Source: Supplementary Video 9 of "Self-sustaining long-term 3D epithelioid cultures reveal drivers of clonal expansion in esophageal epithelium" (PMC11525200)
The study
The authors grow mouse oesophageal epithelium as "epithelioids", layered sheets of keratinocytes on permeable membrane inserts, kept without passaging, and use them to study how cells and their descendants behave and compete over months.

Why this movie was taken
It is part of the lineage tracing. Epithelioids from Rosa26 confetti/confetti mice were treated in vitro with adenovirus carrying Cre recombinase, which switches on heritable fluorescent colours in individual cells, so descendants keep the colour. The unit followed is a single-colour area, a patch of one colour that may come from one cell or from same-coloured neighbours. No drug or added mutation is described. One region of the culture was imaged repeatedly in an Incucyte system (×4 objective, whole-well imaging about once a week). Colours shown are green, yellow and red-orange; which fluorescent protein each represents, and what dark areas contain, is not stated. Single panel; labels run from 4 to 20 weeks in 15 frames, so intervals may be uneven. Scale bar 1 mm according to the caption.

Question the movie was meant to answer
How does the area of a single-colour patch behave over time in this culture?

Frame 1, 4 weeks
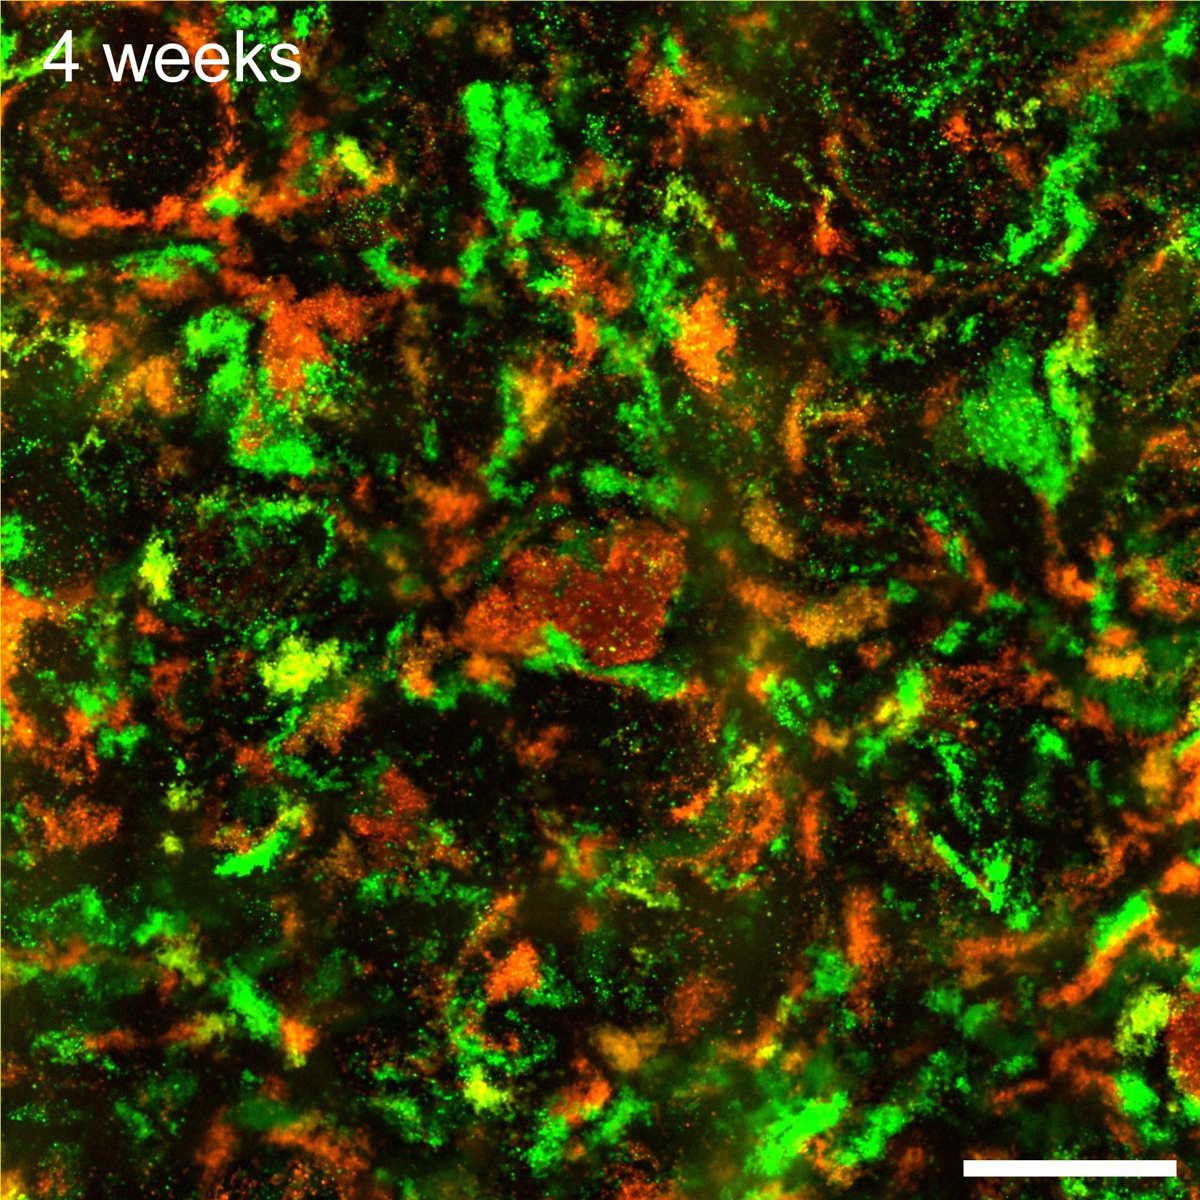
This is a living sheet of mouse oesophageal keratinocytes. In this tissue, proliferating cells in the basal layer either divide again or differentiate, move up through the suprabasal layers and are shed. Each lost basal cell makes room for a neighbour's division, so in a full sheet a family of cells grows as others shrink or vanish. Transient Cre recombined the confetti alleles, and because that is a DNA change, every descendant inherits its parent's label. Homozygous confetti cells can carry two fluorescent proteins [PMC8858928], which could account for some intermediate hues. The experiment asks whether single-label patches hold their area, expand or disappear when no mutation or drug has been added.

At 4 weeks the sheet is a fine mosaic. Most patches are irregular, ragged and a few hundred micrometres across, interlocking with differently labelled neighbours; one compact patch near the centre is about 1.1 mm long and 0.5 mm² in area. Between them lie many isolated labelled specks, probably single cells or tiny groups, some perhaps differentiated cells lying over other patches. Two dark areas stand out because they are round and ringed by labelled strips: one about 1 mm across at the upper left, the other about 0.7 mm across beside the central patch. They may hold cells that are unlabelled, dim or carrying a label not displayed, and need not be gaps. Same-label neighbours can merge, so a large patch is not necessarily one clone, and a single time point cannot show which are growing.

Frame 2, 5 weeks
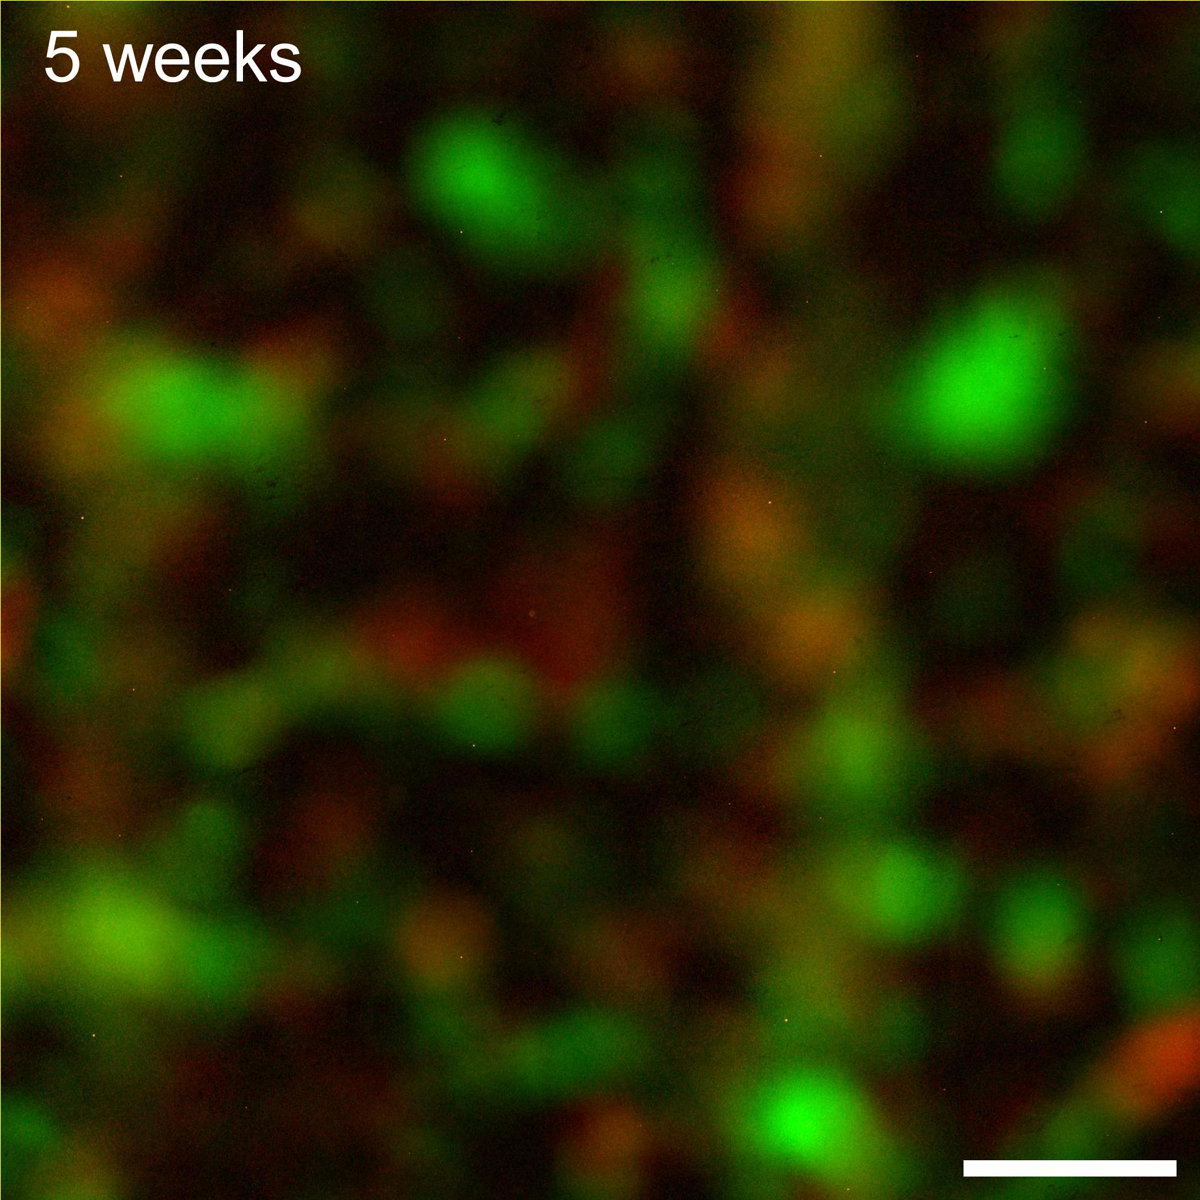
The sheet's broad mosaic appears to persist through this week, suggesting that labelled keratinocytes and their descendants stayed close together rather than dispersing. The millimetre-scale central patch is still recognisable, with differently labelled neighbours along its lower edge, and several of the strongest patches above it, to its left and to its right keep roughly the same relative positions. In adult mouse oesophagus in vivo, basal cells divide about twice a week; if the culture turns over at anything like that pace, many cells have been replaced while the large patches held their place. Cohesion between keratinocytes and local replacement of lost cells would probably produce this.

The 5-week image is badly out of focus, so the rounded, merged outlines and missing single-cell specks cannot be read as patch growth, fusion, shedding or loss of label. Whether any patch gained or lost area this week remains open.

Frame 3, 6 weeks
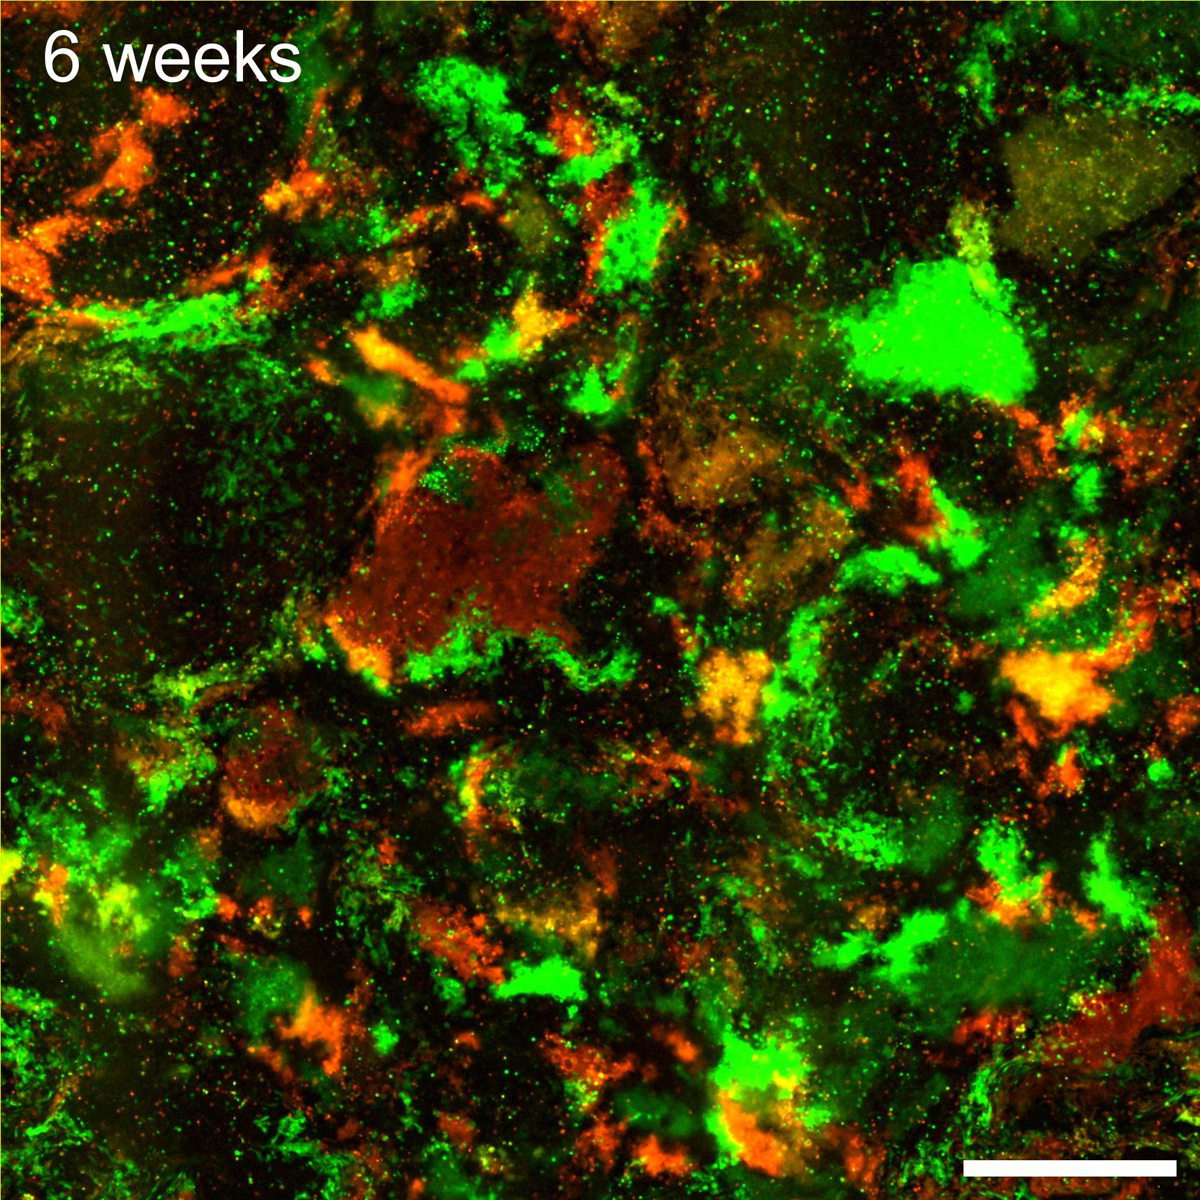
Some keratinocyte families and some dark areas are already expanding at 6 weeks while the mosaic between them is pushed aside. The central patch is still compact, but its area has gone from about 0.5 mm² at 4 weeks to about 1.0 mm², with differently labelled cells still along its lower edge. Beside it, the small round dark area has widened from about 0.7 to 1.5 mm; it is now nearly free of labelled patches, and strips of labelled cells follow its rim. The whole field has shifted, but not as one piece: the strong patch toward the upper right and the central patch have moved apart by several hundred micrometres, so the sheet between them changed as well as its framing. With focus recovered, the ragged, interlocking borders return, so the smooth outlines at 5 weeks were blur.

Patch interiors look largely continuous, as expected if daughters stay beside their parents and fill nearby vacancies. Isolated, roughly cell-sized specks of other labels lie across even the densest patches. They are probably differentiated cells above the basal layer or shed cells on top, although small basal intruders cannot be excluded.

Division, spreading or merger with similarly labelled neighbours could each enlarge the central patch. The dark area could be growing by division of undisplayed cells or by local thinning, and the frames do not separate these.

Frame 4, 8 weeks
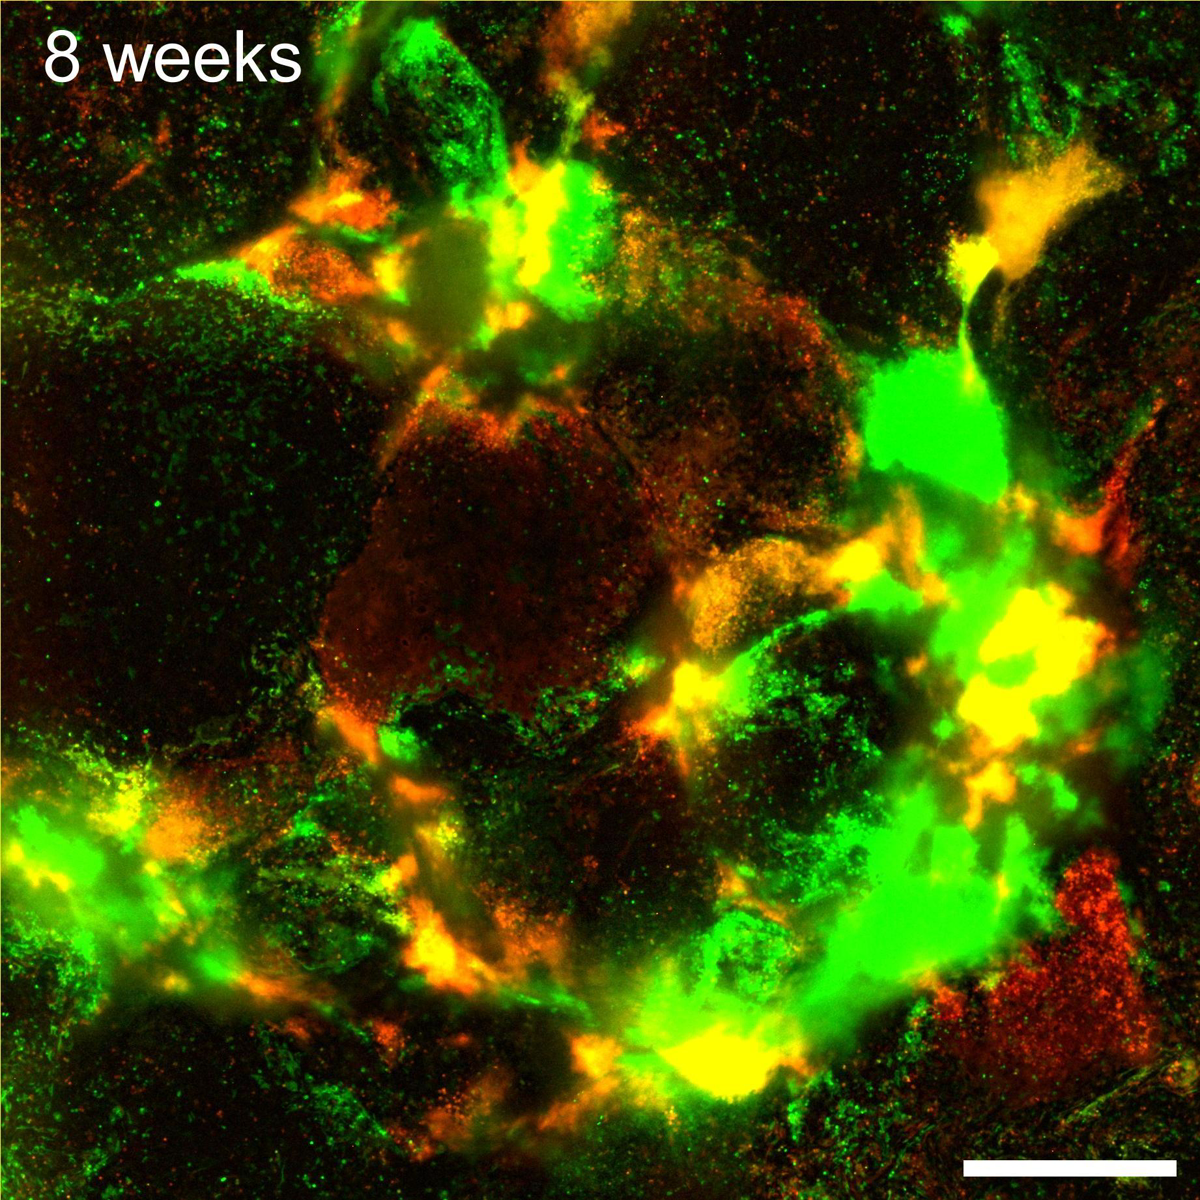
The labelled families have been gathered into thick, bright cords that run along the seams between several rounded territories. The central patch is one of these territories; the dark area beside it is another, now about 2.2 mm across, and a third, speckled one lies below. At the top, scattered patches above the central patch converged into a bright knot, and others now line a thick, blurred ridge down the right side. The compact patch at the upper right became smaller and blockier, and its neighbour above shrank and brightened, with a drawn-out strand now linking them. Brighter signal in less area fits the same cells being packed or stacked. Growing territories could have squeezed their neighbours into the seams; contraction of the sheet along these bands would look similar.

The central patch did the opposite, becoming rounder, about 1.5 mm across and nearly twice as large (about 1.8 mm²), while labelled cells along its lower edge thinned into fragments. Its label dimmed to less than half, so stretching or thinning probably accompanied the growth, since added cells alone should not dim the label. Reduced expression, shedding of upper layers or changed imaging could contribute. Patch area therefore now reflects tissue mechanics as well as cell gain and loss, so this enlargement is not yet evidence of a competitive advantage.

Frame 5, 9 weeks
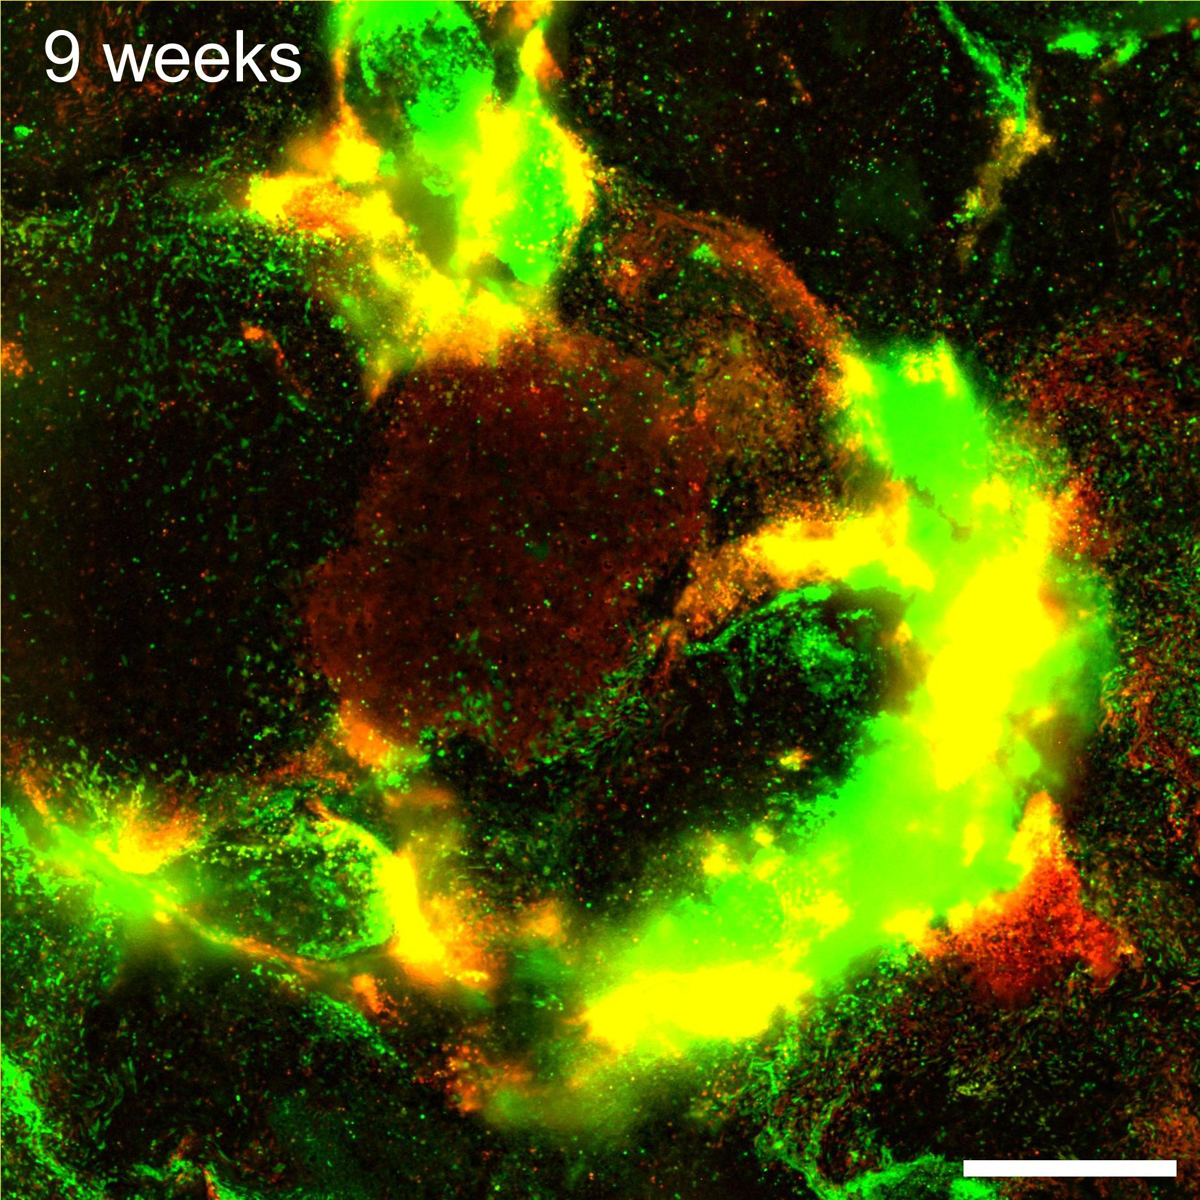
Labelled families are still being gathered into thick cords, and the ridge to the right of the central patch has consolidated. Families that were separate islands at 8 weeks now form a nearly continuous, blurred band. Its label has become mixed where one label dominated, which fits differently labelled layers stacking, though saturation and out-of-focus light also blend signals. Merging here therefore need not mean clonal expansion. The patch outside the ridge's lower end shrank and now tapers into it, as if pulled in or overrun by the band. At the upper right, the strand to the ridge is gone and the patch it joined is reduced to a thin remnant, so that link probably broke and its cells retracted or were shed.

The central patch widened again, to nearly 2 mm and about 2.6 mm², spreading over part of its fragmented lower border. Its area rose by almost half in a week, yet its label did not fade further, so stretching alone explains this growth less well than last week's. Division is plausible, and outward growth of this patch and of the dark territory beside it could itself be packing the cords, but the frames cannot separate pushing from contraction.

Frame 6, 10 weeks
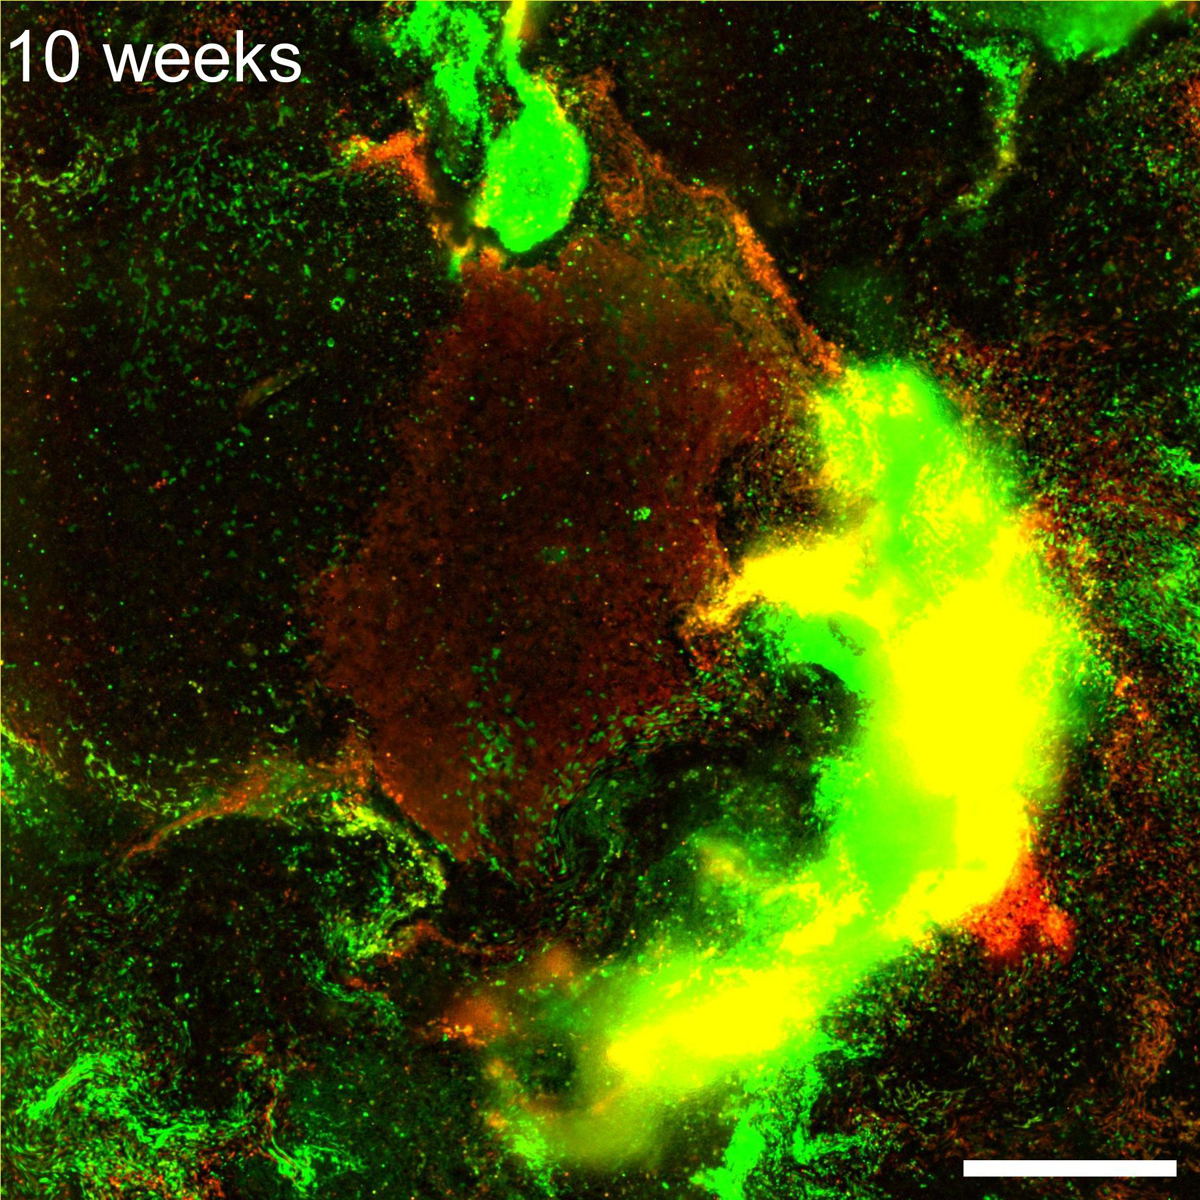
The piled-up cords are coming apart on two sides of the central patch, and the patch now reaches into that territory. Above it, most of the thick mixed-label mass is gone, leaving one compact, sharp-edged patch and a thin remnant. At the lower left, dense knots have given way to narrow strands and scattered cells. Stacked upper layers probably detached and were shed, although flattening cannot be excluded. The right-hand ridge persists, so this release is local.

The central patch lengthened to nearly 3 mm, advancing toward the surviving upper patch and down through its fragmented border, where labelled specks from that border now lie within or over it. Its upper left edge moved inward, so part of the change is reshaping, and part of the gain at upper right may be merger with similarly labelled neighbours. Net area still appears larger without clear further dimming, which strengthens the case for division filling released space, but does not show that its cells outcompete neighbours.

